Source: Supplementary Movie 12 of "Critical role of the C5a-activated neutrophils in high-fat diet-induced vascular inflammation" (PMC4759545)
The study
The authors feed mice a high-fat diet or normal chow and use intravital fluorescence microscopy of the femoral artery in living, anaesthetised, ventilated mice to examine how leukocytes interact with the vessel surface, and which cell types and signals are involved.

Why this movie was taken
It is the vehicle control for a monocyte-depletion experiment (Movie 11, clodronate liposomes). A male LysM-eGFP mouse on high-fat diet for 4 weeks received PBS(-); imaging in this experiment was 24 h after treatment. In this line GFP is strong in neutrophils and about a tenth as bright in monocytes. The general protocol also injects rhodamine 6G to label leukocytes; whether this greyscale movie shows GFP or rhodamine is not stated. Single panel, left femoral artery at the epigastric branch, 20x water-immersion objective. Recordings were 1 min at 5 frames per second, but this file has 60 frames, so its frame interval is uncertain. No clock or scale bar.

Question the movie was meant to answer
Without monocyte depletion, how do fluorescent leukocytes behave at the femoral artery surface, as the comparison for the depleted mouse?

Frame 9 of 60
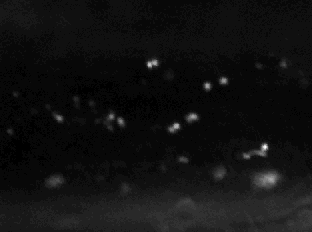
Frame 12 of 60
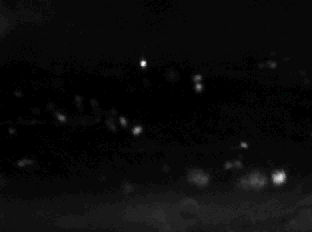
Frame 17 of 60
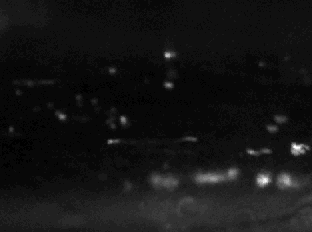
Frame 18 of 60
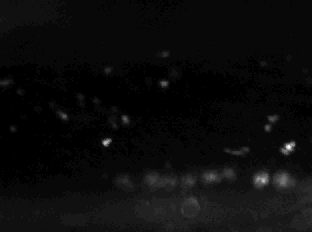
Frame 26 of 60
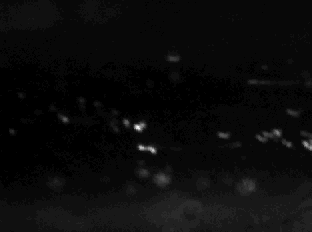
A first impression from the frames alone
One dim leukocyte creeps downstream very slowly while its held neighbours only drift with the tissue. Seen: the held cells, including a dim one just above this cell, drift slowly upstream with the tissue. This cell shares that drift between about frames 7 and 18, then falls behind and ends more than a cell width downstream relative to them. The move is intermittent: early creep, a pause, then later creep. Rollers cover that distance in one to a few frames. Established: patrolling monocytes crawl on endothelium in other vessels using LFA-1. Inference: it could be integrin-dependent crawling, or rolling on many bonds. A fixed optical spot is unlikely because the cell moved with the tissue for part of the movie. Crawling along the flow in a high-shear artery would be a third behaviour besides rolling and holding.

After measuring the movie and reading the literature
A few artery-wall leukocytes slip slowly downstream
In the femoral artery of one mouse on a fatty diet, a leukocyte really does slip slowly downstream past cells that stay put; the same kind of motion shows in one of five comparison movies, and a recording this short cannot tell slow rolling from crawling.

First, what could not be tested: cell type, integrin dependence and long-term path. These files carry no lineage label or blocker, and probably last about 12 s. So crawling, the interesting reading, is untested.

What is seen is firm. A dim leukocyte at the downstream edge of a high-fat-diet femoral artery is a single unbroken spot from frame 3 to 60. Against three held cells it slips downstream at 0.188 ± 0.003 px per frame, 10.6 px in all, about two cell widths; its nearest held neighbour shifts 0.5 px. Stretching of the tissue does not explain it: a field fitted to five held cells predicts +8.65 px, and the cell moved +0.15. It follows tissue jitter with a gain of 0.97 to 0.99, so it rides on the wall.

The first reading needs two changes. The cell slips in frames 7-18 too, and never fully stops. Nor is it alone: 4 of 17 long tracks in this movie slip, though one is near the noise and one lies in a crowded cluster.

Does it repeat? In 1 of 5 movies opened. In Movie 10, 6 of 15 long tracks slip, some bright, and two go from faster rolling to near rest. None slips in Movies 5, 6, 11 or 13, where 0 to 7 long tracks existed, although added test spots like the target were recovered 6 of 6 in each. That speaks against a general behaviour. With one long track in the clodronate movie, it says nothing about monocytes.

I favour slow many-bond rolling or slippage after capture (65%), with crawling second (28%). Against my reading, the cell speeds up again after frame 38, and its inferred speed, 41 µm/min with the printed scale bar at 5 frames per second, is near the 36 µm/min published for arterial patrolling. That review also reports a downstream bias in arteries and more femoral patrolling on western diet, but describes meandering paths and asks for 90 s before excluding slow rolling. Ours is straight and short. If the true interval were 1 s, the speed would be 8 µm/min and crawling would gain.

The paper scores only rolling and adhesion. The laboratory's earlier rule calls a cell adherent if it does not move for 3 s; if used here, a cell moving about half a width in 3 s could be scored either way (inference). Slow downstream motion on arterial endothelium is already described, so interest is modest.

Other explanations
1. Integrin-dependent crawling or patrolling (about 28%). FOR: speed near 36 µm/min, and arterial patrolling has a downstream bias. AGAINST: nearly straight path, whereas arterial patrollers meander (confinement ratio 0.22); the track is probably 12 s, against the advised 90 s; no marker, no visible polarisation; bright cells in Movie 10 slip too. Not testable here.
2. Uneven tissue deformation or different depth (about 3%). FOR: the target sits at the image edge, outside the held cells, so the affine prediction is an extrapolation. AGAINST: predicted +8.65 px against observed +0.15; held and slipping cells are intermingled; jitter gain 0.97-0.99.
3. Several dim cells replacing one another (under 2%). AGAINST: smooth unbroken track of constant width.
4. Fixed optical spot or decoding artefact (under 1%). AGAINST: follows tissue jitter; no duplicated frames.

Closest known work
PMC5742122 (opened), nearest: review of monocyte patrolling. About 36 µm/min in mouse carotid, downstream bias only in arteries, more patrollers in wild type mice on western diet, and raised patrolling in the femoral vasculature on western diet. Same: slow downstream motion on arterial endothelium under a fatty diet, similar speed if 5 fps. Differs: labelled nonclassical monocytes, minutes-long meandering paths. LEFT AS NEW: only that unlabelled-by-type slow cells appear in these two femoral-artery movies beside rollers and held cells.
PMC3098847 (opened): same laboratory and artery; adherent means not moving for 3 s. Differs: counts only in the passages read.
PMC4928115 (abstract only): neutrophil rolling at high shear with tethers and slings; in vitro.
PMC5098908 (abstract only): neutrophil slow rolling in cremaster, not an artery.
PMC8485030 (abstract only): review of patrolling crawling.

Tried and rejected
First tracking scripts printed nothing or crashed and were replaced. A first drift chain followed rollers in Movies 11 and 5 and was replaced by bounded image correlation. Deformation was tested with an affine field and rejected. An earlier view that Movies 5, 11, 13 were unusable was dropped after added test spots were recovered there. Dimness as a sign of a monocyte was rejected within Movie 10, where slipping cells range from detector amplitude 15 to 110; brightness is not comparable between movies. The jitter period as a clock is ambiguous. Whether the target was the bright roller of frame 1 could not be settled.

